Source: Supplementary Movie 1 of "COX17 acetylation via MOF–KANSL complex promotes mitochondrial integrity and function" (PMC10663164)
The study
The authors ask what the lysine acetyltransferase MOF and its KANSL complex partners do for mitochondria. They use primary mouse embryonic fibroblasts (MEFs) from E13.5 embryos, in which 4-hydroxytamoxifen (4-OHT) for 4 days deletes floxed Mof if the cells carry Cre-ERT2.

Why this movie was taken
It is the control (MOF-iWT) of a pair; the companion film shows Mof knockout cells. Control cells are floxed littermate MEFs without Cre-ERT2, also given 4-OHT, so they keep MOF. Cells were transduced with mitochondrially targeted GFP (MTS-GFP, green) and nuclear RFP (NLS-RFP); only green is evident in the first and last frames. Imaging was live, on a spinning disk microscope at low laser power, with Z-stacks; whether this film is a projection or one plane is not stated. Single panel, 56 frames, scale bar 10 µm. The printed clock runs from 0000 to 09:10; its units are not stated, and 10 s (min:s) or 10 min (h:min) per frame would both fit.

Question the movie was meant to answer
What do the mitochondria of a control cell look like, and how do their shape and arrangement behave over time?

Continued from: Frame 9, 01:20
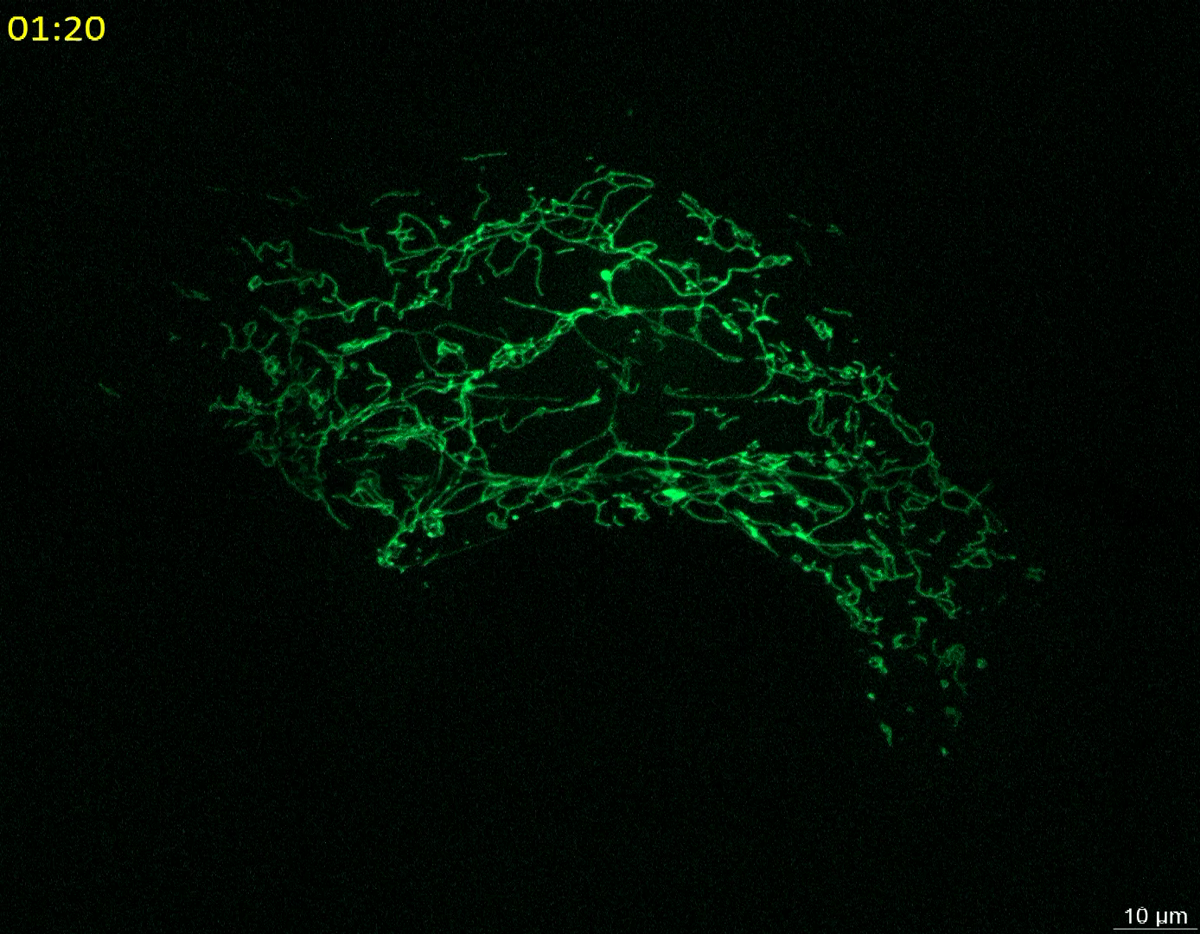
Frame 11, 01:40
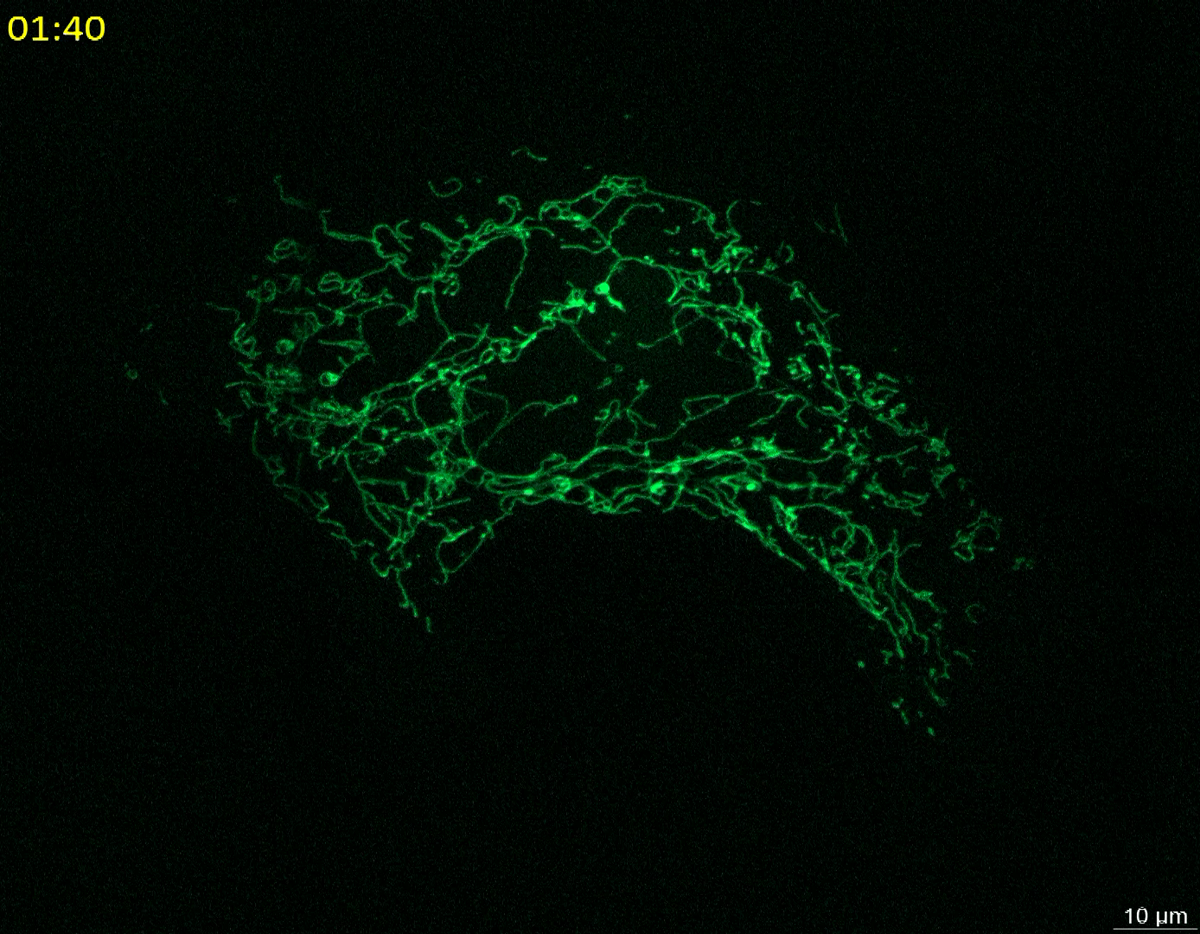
The cell takes apart its central crossing while drawing other mitochondria out toward its ends. The horizontal branch to the far side gives way first. A faint arc then spans the gap below it, but by now only two free-ended pieces remain, about 5 µm apart along the same curve. That favours breakage, probably by fission or tension, over sideways movement. The strand's end has become clumped and interrupted. The swollen body persists near the lower end of the link, with a short tubule attached, supporting a swelling within a tubule.

A new oblique tubule of about 17 µm now connects, or overlaps, the concave-edge bundle and the far side, so the losses are local. In the tail, curly pieces have been progressively replaced by long, nearly parallel tubules, reversing the earlier thinning there. Tubules also reach several micrometres beyond the lower left corner; motors, or protrusion of the unlabelled cell edge, could carry them.

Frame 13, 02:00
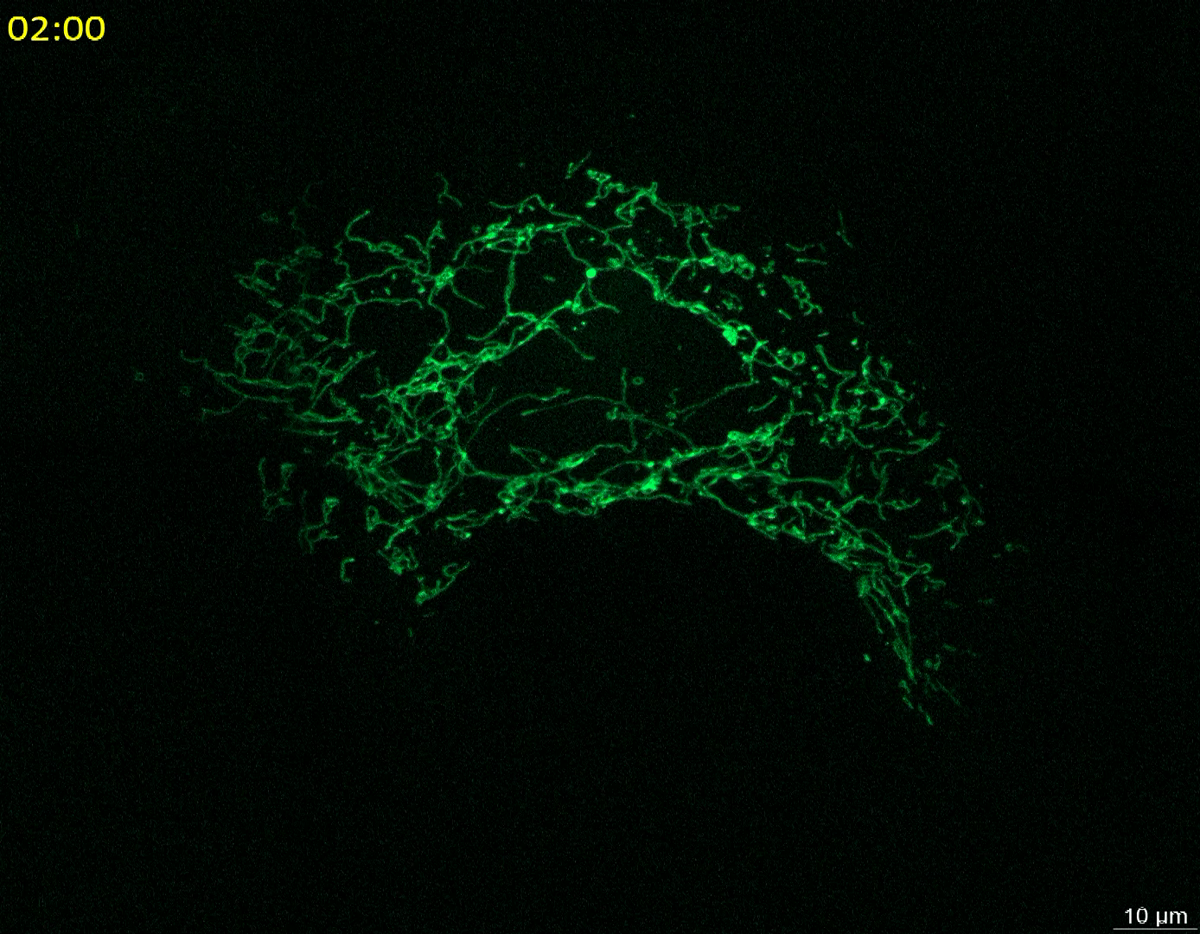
The cell restores its upper connection while its mitochondria change from straight to curled along the concave edge. The tubule hanging from the upper band first shortens to about 5 µm, then reaches the central strand as a line of about 9 µm. Retraction followed by motor-driven extension would explain this, though a new tubule is possible. The broken crossing is not rebuilt. Instead, the strand sends out a thin tubule of about 10 µm that soon shortens or breaks, and a faint arc of roughly 20 µm, possibly several overlapping tubules, then spans the lower region. The swollen body persists on the link.

The concave-edge bundle stays fairly straight at first, then becomes curly and clumped, as do tubules at the lower left corner. Lost tension or microtubule alignment, perhaps from retraction of the unseen cell edge, could cause this. Meanwhile, tubules at the left end fan outward in near-parallel rows. Short pieces are conspicuous on the far side, but long tubules still dominate.

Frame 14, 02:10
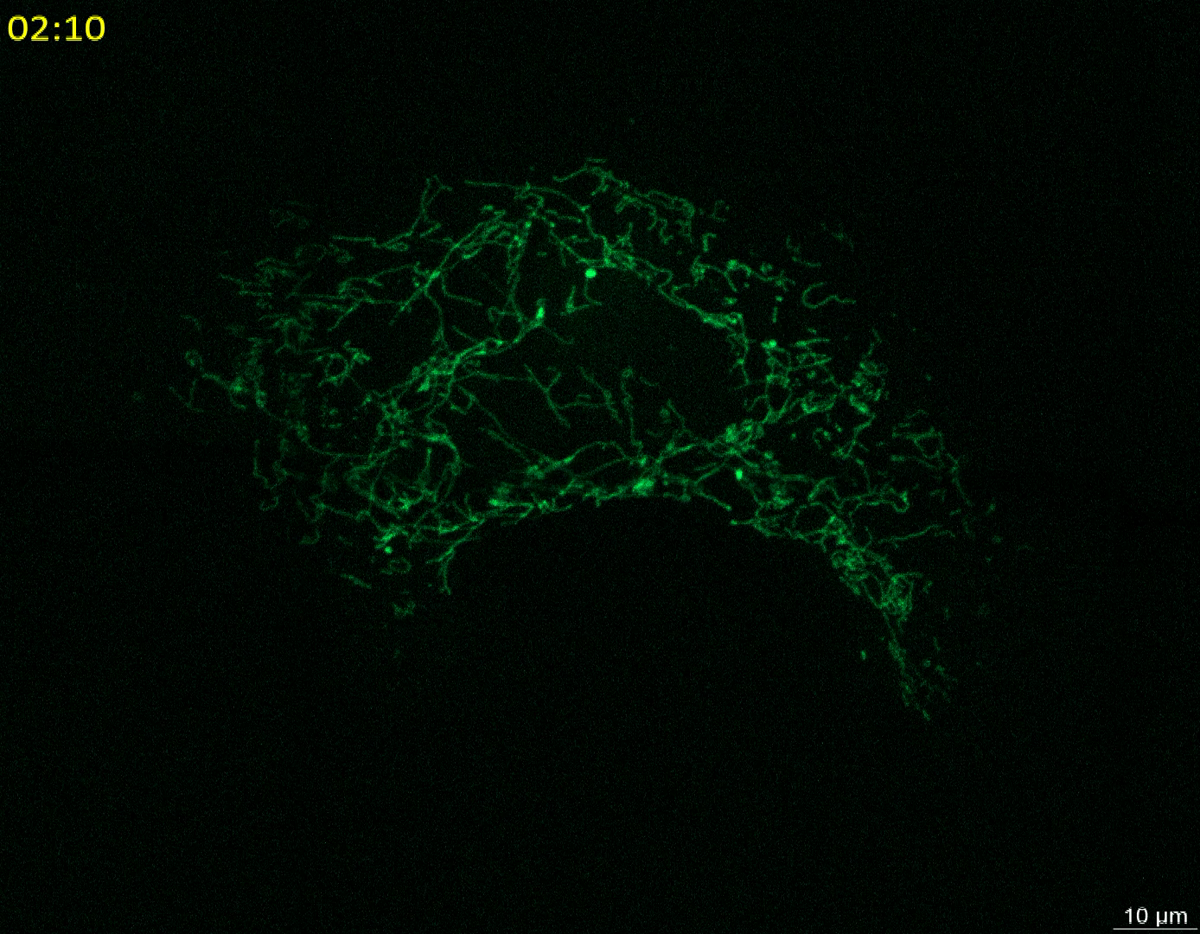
The cell breaks the link through the swollen body while keeping its neighbouring connection, so mitochondria only micrometres apart remodel independently. The central strand now ends about 4 µm short of its earlier reach in a bright, clumped tip, with a separate short piece beyond it. The swollen body stays in place with a hooked tubule attached. Scission followed by recoil would explain this arrangement, although motor-driven retraction is possible. The tubule joining the strand to the upper band persists and looks thicker or doubled.

In the lower region, the faint arc has given way to shorter oblique and branched tubules. Fission, rearrangement of overlapping tubules or new arrivals could each explain this. The upright tubule there persists, its tip now looped close to where the small ring lay.

The tail's near-parallel tubules have partly curled, whereas pieces at the lower left corner give way to a branched tubule leading outward from the bundle. The whole signal is dimmer and softer, probably from focus, so losses of faint tubules are uncertain.

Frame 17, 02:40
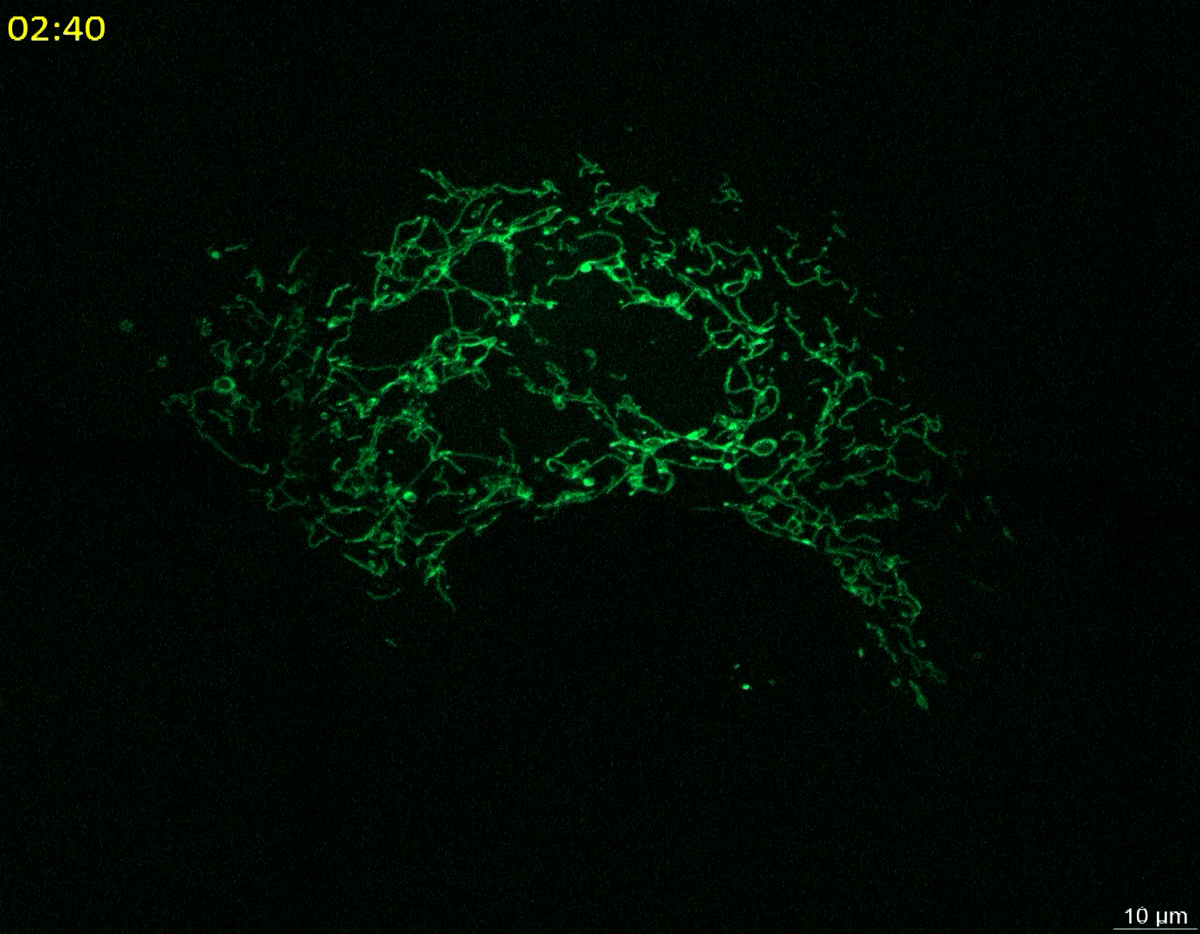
The cell reroutes its central network: the strand's tip separates from its base but stays joined to neighbouring mitochondria. The strand first extends again toward the swollen body, then its end clumps, and a gap of about 4 µm now divides it. Fission or tension could cause this. The isolated clump still meets the upper band through an upright tubule and a newer oblique one, while another tubule links the band to the strand's base.

In the lower region, scattered pieces give way to branched tubules from the concave-edge bundle, then to a diagonal chain of about 20 µm approaching the strand. Extension and fusion could build this, though some links may be overlaps. The swollen body is now teardrop-shaped with tubules on both sides, supporting a swelling within a tubule.

Closed loops appear near the far-side junction, perhaps tubules fused back on themselves, and another ring lies at the left end. The signal is sharper again, supporting a focus effect at 02:10, and long tubules still dominate.

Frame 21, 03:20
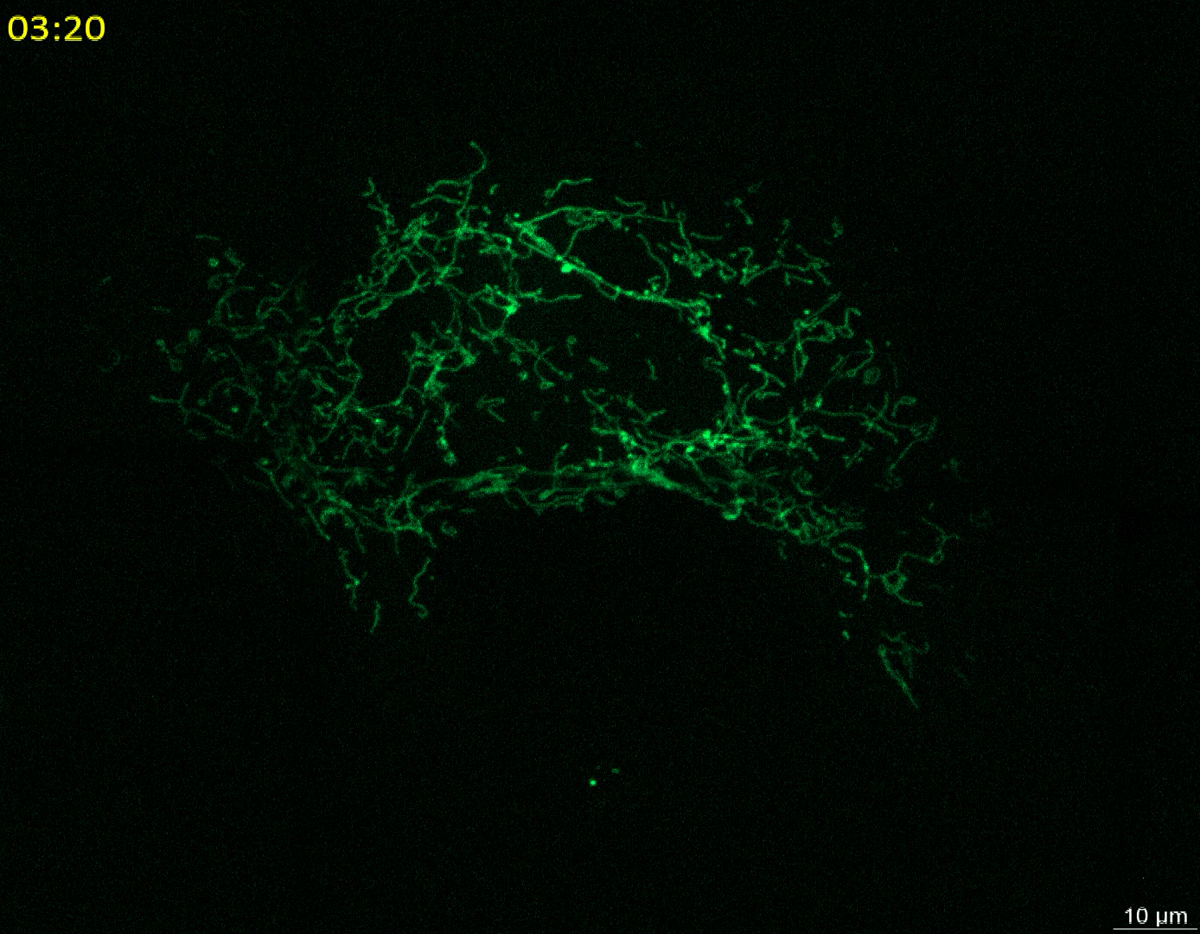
The cell dismantles its diagonal crossing and gathers long mitochondria into bundles around the cleared centre. The diagonal chain first straightens to roughly 17 µm, then becomes faint and interrupted. By now a short tuft remains at the concave-edge junction, with isolated rods and a small ring across the centre. Stretching followed by fission, with the ends retracting, fits this order, though tubules leaving focus could contribute.

At 03:00 some tubules along the upper rim carry hollow-looking bulbs, the largest about 3 µm across, where loops lay one step before; they are gone at 03:10. Transient matrix swelling or tightly curled loops would both fit, so not every change in shape needs fission.

Meanwhile, the tubules holding the swollen body extend and align into a thick, nearly straight cable of about 26 µm, apparently several tubules side by side. The body stays on it, so the swelling survives extensive remodelling nearby. The concave-edge bundle also becomes straighter and more continuous, reversing its earlier curling, probably by renewed alignment along microtubules. The strand's former tip persists as a bright node while its attached tubules change.

In the tail, a gap now separates the tip's mitochondria from the rest. Separate short pieces are more evident than in the first hour, but many long tubules remain.

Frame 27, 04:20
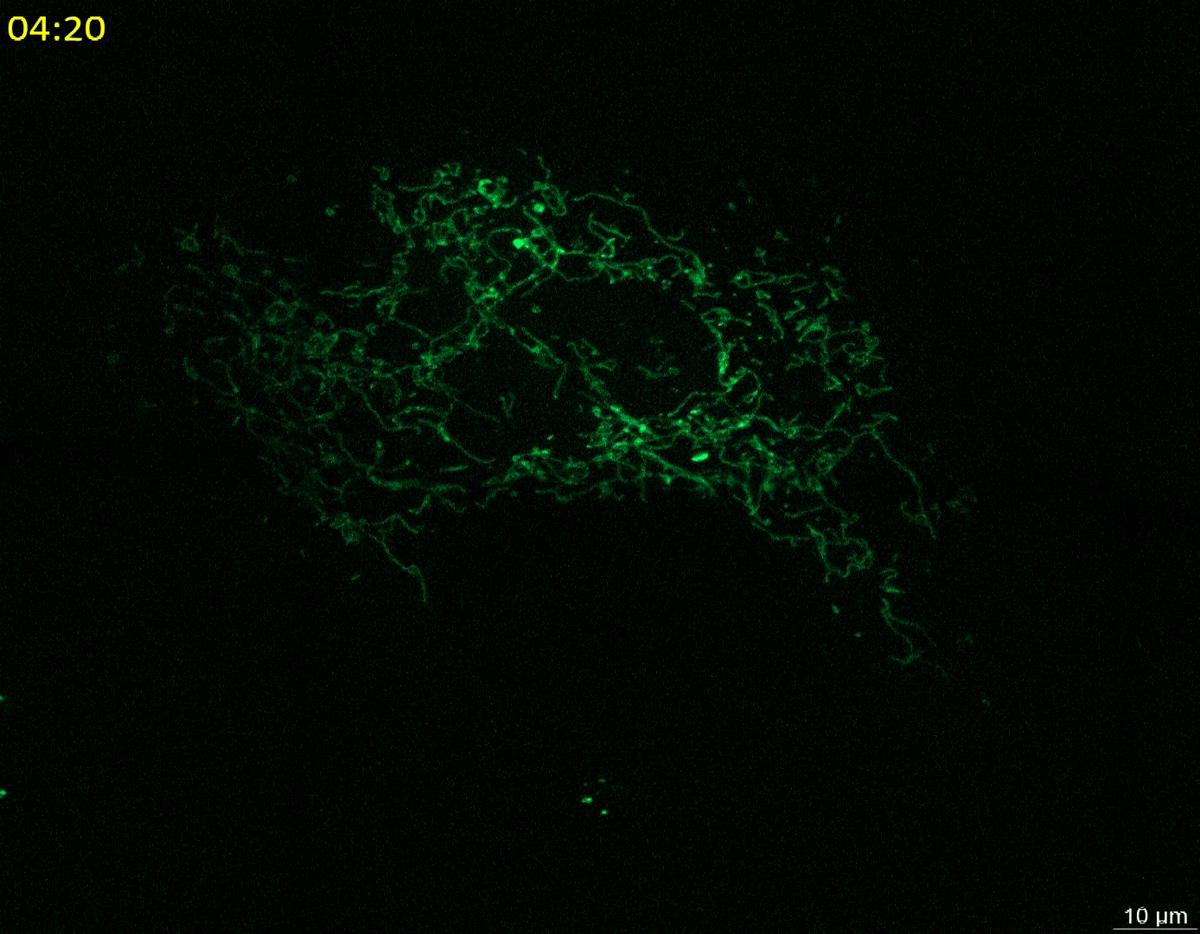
The cell breaks up its thick cable and rebuilds its diagonal crossing, so cabling and bridging alternate. The cable divides within one clock step, leaving the swollen body beside a short piece and then at the end of a curved tubule. Fission or tension could cause this, though parallel tubules may simply have separated.

Long thin tubules then span the centre, break into curly pieces within about 20 min, and now form an interrupted diagonal of roughly 25 µm from the strand to the concave-edge junction. Such recurrence suggests that lasting microtubule tracks guide short-lived mitochondrial contacts.

The swollen body stays almost in place for 50 min while its connections change, then appears about 6 µm away, near a second sphere. Motors may have moved it, but identity is uncertain. A compact, bright rod also appears near the bundle, its origin unclear.

The bundle has curled and broken up again, while thin tubules refill the tail's gap, so the separation there was temporary. The elongated state is weakening, however. Around the centre, stretches between branches or crossings now average about 1.8 µm, against 2.1 µm in the first hour, and separate short pieces take up more of the population. Signal loss alone does not account for this; a shift toward fission, or more frequent curling and crossing, could.

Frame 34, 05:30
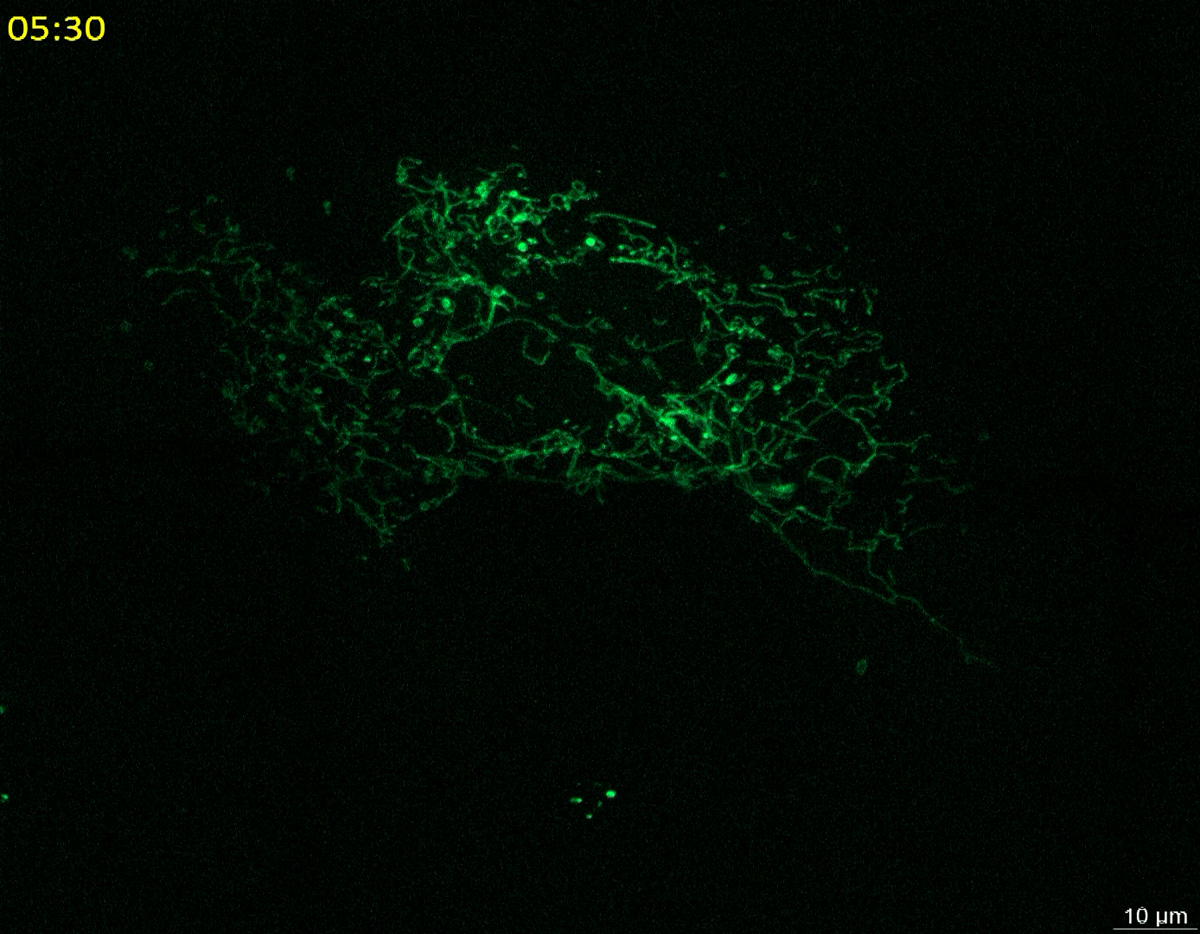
The cell rebuilds and then breaks its central crossing once more, while stretching a few mitochondria far into a tail that holds ever fewer of them. The diagonal first falls into short pieces. Within 10 min of clock time, long thin tubules then span the centre to the concave-edge junction, and now a branch of about 14 µm ends freely, with a hooked piece beyond it. Fission or tension could explain this; the recurrence again suggests persistent tracks with transient contacts.

In the tail, two long straight tubules appear, probably drawn out by motors along microtubules. One route now carries a thread of about 30 µm, perhaps several mitochondria end to end. The other has withdrawn or broken, leaving a small ring where its tip lay, while mitochondria also pull back at the lower left corner. These threads run against a steady trend: the centre of the mitochondrial population has moved about 7 µm from the tail and concave side since the start, while debris outside the cell has not shifted that way. The share of signal beyond the starting level of the concave edge has fallen from about a quarter to about 6%. Slow migration with tail retraction would explain this, though the cell edge is unlabelled and the tail has also dimmed.

Bright spheres move into the upper gap without visible tubules, so if the swollen body is among them, it has detached. Spheres and rings look more numerous, possibly from swelling or imaging stress. Long tubules remain, but they no longer dominate around the centre.

